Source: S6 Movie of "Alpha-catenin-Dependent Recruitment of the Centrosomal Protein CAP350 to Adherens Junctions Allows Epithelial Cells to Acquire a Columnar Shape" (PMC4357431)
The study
The authors reduce CAP350, a large microtubule-binding protein known from the centrosome, in MDCKII dog kidney epithelial cells, and test what it does in cell contacts, microtubule organisation and cell shape.

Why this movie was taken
It is the knockdown, subconfluent (non-polarised) condition in a set that compares control and knockdown cells, before and after four days of polarisation. Cells were infected with a mix of three shRNA lentiviruses against CAP350 (carrying GFP, not visible as a separate colour here), plated three days later, and induced with tetracycline for 12 h to express Ruby-EB3. EB3 binds the growing plus ends of microtubules, so each bright moving spot or short streak (a "comet") marks a growing microtubule end. Single greyscale panel; 13 frames, one every 24 s, 0 to 288 s (clock at top right). No scale bar in the frames. The control is a separate movie.

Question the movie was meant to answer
How many growing microtubule ends are there in these cells, where are they, and where do they come from?

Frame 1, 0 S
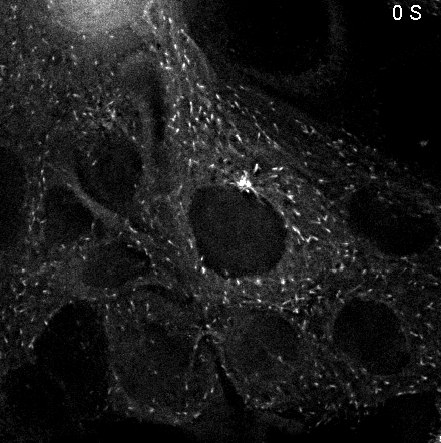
Microtubules in these MDCK kidney cells grow by adding GTP-tubulin at their plus ends, and EB3 binds the freshly added stretch, dropping off as the lattice matures. Each Ruby-EB3 comet therefore reports a microtubule that is growing, while paused, shrinking or stable ones stay unseen. In subconfluent epithelial cells the centrosome usually nucleates and anchors many microtubules beside the nucleus; during polarisation, many come to be organised from non-centrosomal sites instead. The experiment asks whether cells depleted of CAP350, before that shift, still grow microtubules, and from where.

At the start, the large cell in the middle of the group still has a strong organising centre: EB3 is concentrated in a compact star pressed against its nucleus, with short streaks pointing outward, almost certainly the centrosome. This is not the cell with most EB3; a neighbour at the edge of the field has a far stronger diffuse signal, so expression varies between cells. Another neighbour has a looser, dimmer cluster beside its nucleus; other cells show no clear focus, perhaps because their centrosomes lie outside this optical plane. Plus ends also fill the cytoplasm, skirt the EB3-poor nuclei and line up along elongated cell edges, so growth reaches far from the centrosome. A still cannot show whether those distant ends began there, and without the control or a visible GFP marker, neither comet number nor any cell's knockdown level can be judged.

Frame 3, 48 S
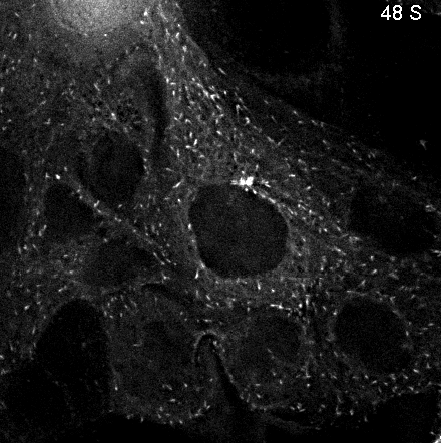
The centrosome keeps feeding new microtubules into the cytoplasm: the EB3-rich focus stays docked on the same point of the nucleus for 48 s while the comets around it are replaced. A steady focus with changing surroundings fits repeated nucleation at one site, and argues against a passive EB3 aggregate. Plus ends near it first lie close along the nuclear envelope, then form a file running from the focus past the nucleus, so successive microtubules probably grow along a shared route, perhaps guided by older ones. Short arms now project to both sides of the focus, probably young plus ends leaving along the nuclear surface.

The neighbour's cluster has fewer comets around its small EB3-free spots, probably vesicles, yet a small bright spot stays in the same place beside its nucleus at 0, 24 and 48 s. That constancy keeps it a candidate organising focus, such as a centrosome partly out of focus, though EB3 cannot identify it. Plus ends still populate distant cytoplasm and now line the narrow cell process more clearly. At rates measured in other cells, from about 0.17 µm/s in myoblasts to 0.3 µm/s in U2OS cells (PMC1971230, PMC4074188), a continuously growing end would move 4 to 8 µm in 24 s, and some growth phases last less than that, so distant comets cannot be traced to their origins.

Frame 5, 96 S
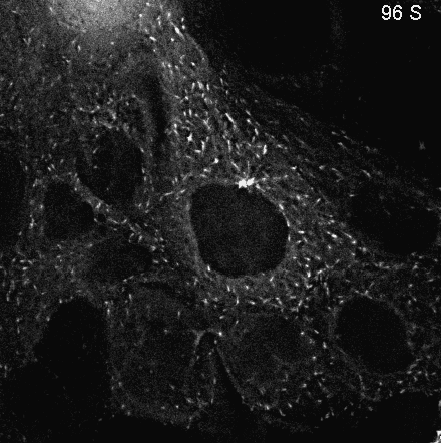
The centrosome is still launching microtubules, now visibly in several directions. Partway through the interval EB3 forms a rosette of short streaks fanning away from the nucleus; by 96 s the focus is a tight, two-lobed core with longer, thin streaks reaching into the cytoplasm. Arms that pointed sideways at 48 s have been replaced by this broader fan, as expected if each frame catches a fresh set of young plus ends.

The two lobes sit almost where two bright points lay at 0 and 48 s. Such recurrence would fit a centriole pair, each nucleating microtubules, but overlapping young plus ends remain possible because EB3 does not mark centrioles.

The file beside the nucleus has loosened: some plus ends still hug the envelope, but many are now spread through the cytoplasm beyond, so any shared track is only one of several routes.

In the neighbour, comets again lie among the EB3-free spots beside its nucleus, around the bright spot that has kept its place since the start. The earlier thinning therefore looks like a fluctuation, and this region may support local growth, perhaps from Golgi membranes or a centrosome partly out of focus.

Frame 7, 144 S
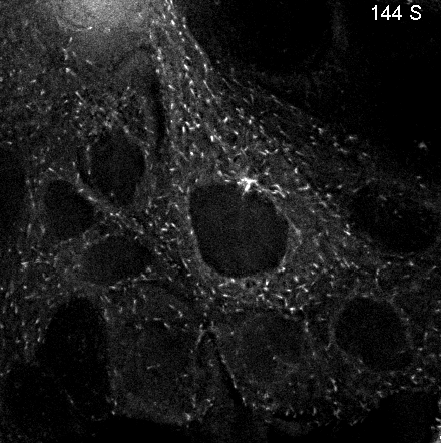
The centrosome is still producing microtubules, and its outline changes as different young ends leave it. The core opens into a multi-armed star by 120 s, then becomes a dimmer, looser star at 144 s, with curved streaks running from its side into the cytoplasm beside the nuclear envelope. Two maxima are still detectable at 120 s, while one side dominates at 144 s, so a centriole pair is neither excluded nor shown. The curved streaks probably mark several microtubules that left along similar paths. Total EB3 at the focus falls only modestly after 120 s, so this looks more like turnover of ends than a switch in output, and a slight focus change could also dim the core.

Farther along that side of the nucleus, comets are somewhat fewer than before, and a faint, kinked line runs off the envelope. This may be weak EB3 on an older microtubule or bundle. Growth elsewhere continues: plus ends form parallel files in the tapering process, as expected if microtubules there are bundled, and are plentiful on the nucleus's far side. Those distant ends need not have started there; 24 s sampling still leaves their origin open.

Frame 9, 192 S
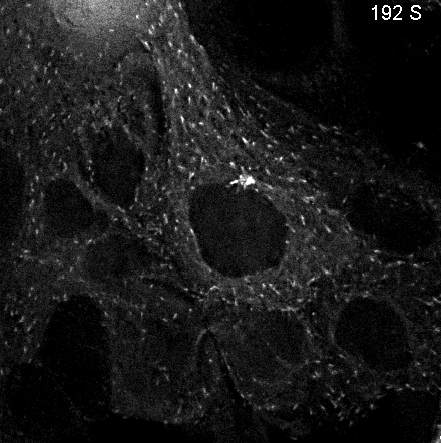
The centrosome goes on producing microtubules, bristling with long arms at 168 s and tightening by 192 s into a bright core with fewer arms, one of them longer than the rest. At 168 s plus ends farther down the nuclear flank appear as many elongated streaks, mostly aligned away from the centrosome. Their alignment fits microtubules growing outward from it, but they are about as numerous as in the two preceding frames, so they need not be one group that left together, and individual ends cannot be matched across 24 s.

By 192 s detectable comets are about 10% fewer across the whole field, and dimmer. A drop shared by many cells at once is more likely a change of focus or brightness than a fall in growth, so the thinner flank and the sparser cytoplasm below the nucleus carry little biological weight.

The kinked line on the envelope is gone by 168 s, so it was not the lasting bundle I suggested, unless it left focus. The tapering process still holds many plus ends aligned with its axis.

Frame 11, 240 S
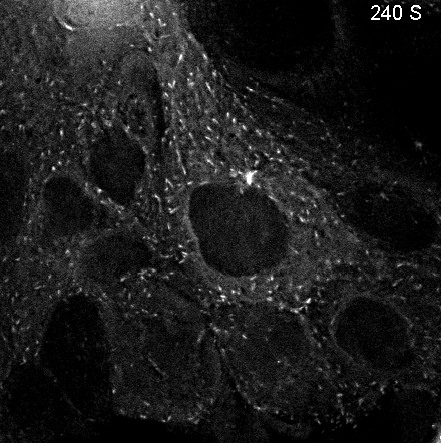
The centrosome keeps producing microtubules from the same docked site. By 216 s its core carries a rosette of short arms, with small comets strung along the adjoining nuclear envelope; at 240 s it is compact again, and streaks lie farther down that flank. Young ends are evidently still leaving along the envelope, but 24 s sampling cannot say whether they go in groups or one after another.

Detectable comets have returned to their earlier level across the field, including below the nucleus, so the dip at 192 s was not a lasting loss of growth. Bright streaks stand out at this cell's lower border, beside the neighbouring cell, at both 216 and 240 s, in a corner that has held streaks repeatedly since the start. Microtubules are probably arriving and growing along the cortex there, though local nucleation is possible.

The cell with the strongest diffuse EB3 now shows a new feature: the faint curved line bordering its rounded bright region brightens from 216 s and has vivid segments at 240 s. EB3 is probably coating one or more microtubules bent along the nucleus or a rounded cell edge. The other neighbour's perinuclear region keeps small bright spots in fixed places among its comets, so a local organising site there is plausible but unproven.

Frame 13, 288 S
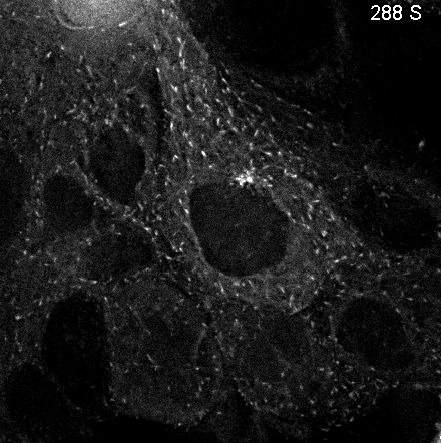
The centrosome ends the movie still producing microtubules. It stays a compact core with a few arms through 264 s, then opens into separate short comets around a smaller bright point by 288 s. EB3 at the focus stays nearly the same in total, so this is a rearrangement of young plus ends, without evidence that more microtubules are starting.

On the nucleus's opposite flank, plus ends briefly form long, bent streaks along the border with neighbouring cells at 264 s, then scatter, some hugging the envelope; microtubules there probably bend along the cell edge. The streaks at the lower border dwindle to a faint line. Because that corner has gained and lost streaks before, this does not separate arriving microtubules from local nucleation, and focus may contribute. In the cell rich in diffuse EB3, the curved line remains bright and extends farther around the rounded region.

A lower neighbour still holds a dense field of comets without a visible focus. Thus at least one cell in this knockdown culture keeps an active centrosome before polarisation; whether its output is normal, or distant ends arise locally, needs matched controls and faster sampling.

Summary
Microtubules in these unpolarised, CAP350-knockdown cells grow both around a centrosome and throughout the cytoplasm. EB3 marks only plus ends that are adding tubulin. In a large central cell, an EB3-rich focus, almost certainly the centrosome, stays docked at the nuclear envelope from 0 to 288 s while the comets around it are replaced, as expected for repeated nucleation at one site. Its form keeps changing: a star at 0 s, a tight two-lobed core at 96 s, a looser star at 144 s, many long arms at 168 s, a compact core at 240 and 264 s, and separate short comets at 288 s. Total EB3 at the focus varies only moderately, and comet numbers around it vary no more than chance would give. The shapes are therefore better read as turnover of young ends than as bursts, although small bursts would escape 24 s sampling.

Growing ends also align in the tapering process, follow cell borders and gather beside a neighbour's nucleus, where small bright spots keep their places. Some other neighbours hold many comets without a visible focus. Comet number across the field shows no sustained decline; a dip at 192 s affects many cells and probably reflects focus or brightness.

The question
The movie answers it partly. Growing ends are numerous: roughly 650 to 750 EB3 spots are detectable per frame in this multicellular field, but overlapping cells, uneven expression and focus prevent a reliable per-cell number. Where they are is clear in every frame: around the centrosome, along nuclei, in the process, at borders and throughout the cytoplasm. The centrosome is a probable source in one cell throughout, and a weaker perinuclear site is possible in a neighbour. Elsewhere the origin is unresolved, because comets cannot be followed across 24 s gaps.

The subconfluent control movie shows persistent foci in at least four cells, and the clearest aster there changes shape too, so changing form is not specific to CAP350 loss. Fewer clear foci here could reflect optical plane or chance, since these are single fields with unknown knockdown per cell. In other cells, CAP350 recruits FOP to regulate microtubule anchoring (reviewed in PMC2586089); EB3 does not mark minus ends, so a docked focus does not show that anchoring is intact. Another knockdown shows why total comets are not enough: loss of Cep192 cut centrosomal output about threefold without changing comets per cell (PMC4074188).

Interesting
1. The centrosome has two bright points at nearly the same places at 0, 48, 96 and 120 s, but not at 240 or 264 s. They may be a centriole pair, each nucleating microtubules, or overlapping young plus ends. Confidence is low, because EB3 saturates the core. Imaging every second in z-stacks with a centriole marker, in control and knockdown cells, would separate these and measure output directly.

2. Bright spots keep their places beside a neighbour's nucleus, among comets and EB3-free spots, through the movie. They may be a centrosome partly out of focus, Golgi or other membranes supporting local growth, or EB3 held on stable structures. Confidence is moderate for the fixed position and low for the cause. Golgi and γ-tubulin markers, plus regrowth after nocodazole washout, would test this.

3. The cell with strong diffuse EB3 signal develops a curved line around its rounded bright region: faint through 192 s, brighter from 216 s, vivid in segments at 240 s, and longer at 288 s. Microtubules may be bending along the nucleus or a rounded cell edge, or abundant EB3 may be coating a bundle. The line is clear, its cause is not. Tubulin, membrane and DNA labels in 3D, across EB3 expression levels, would help.

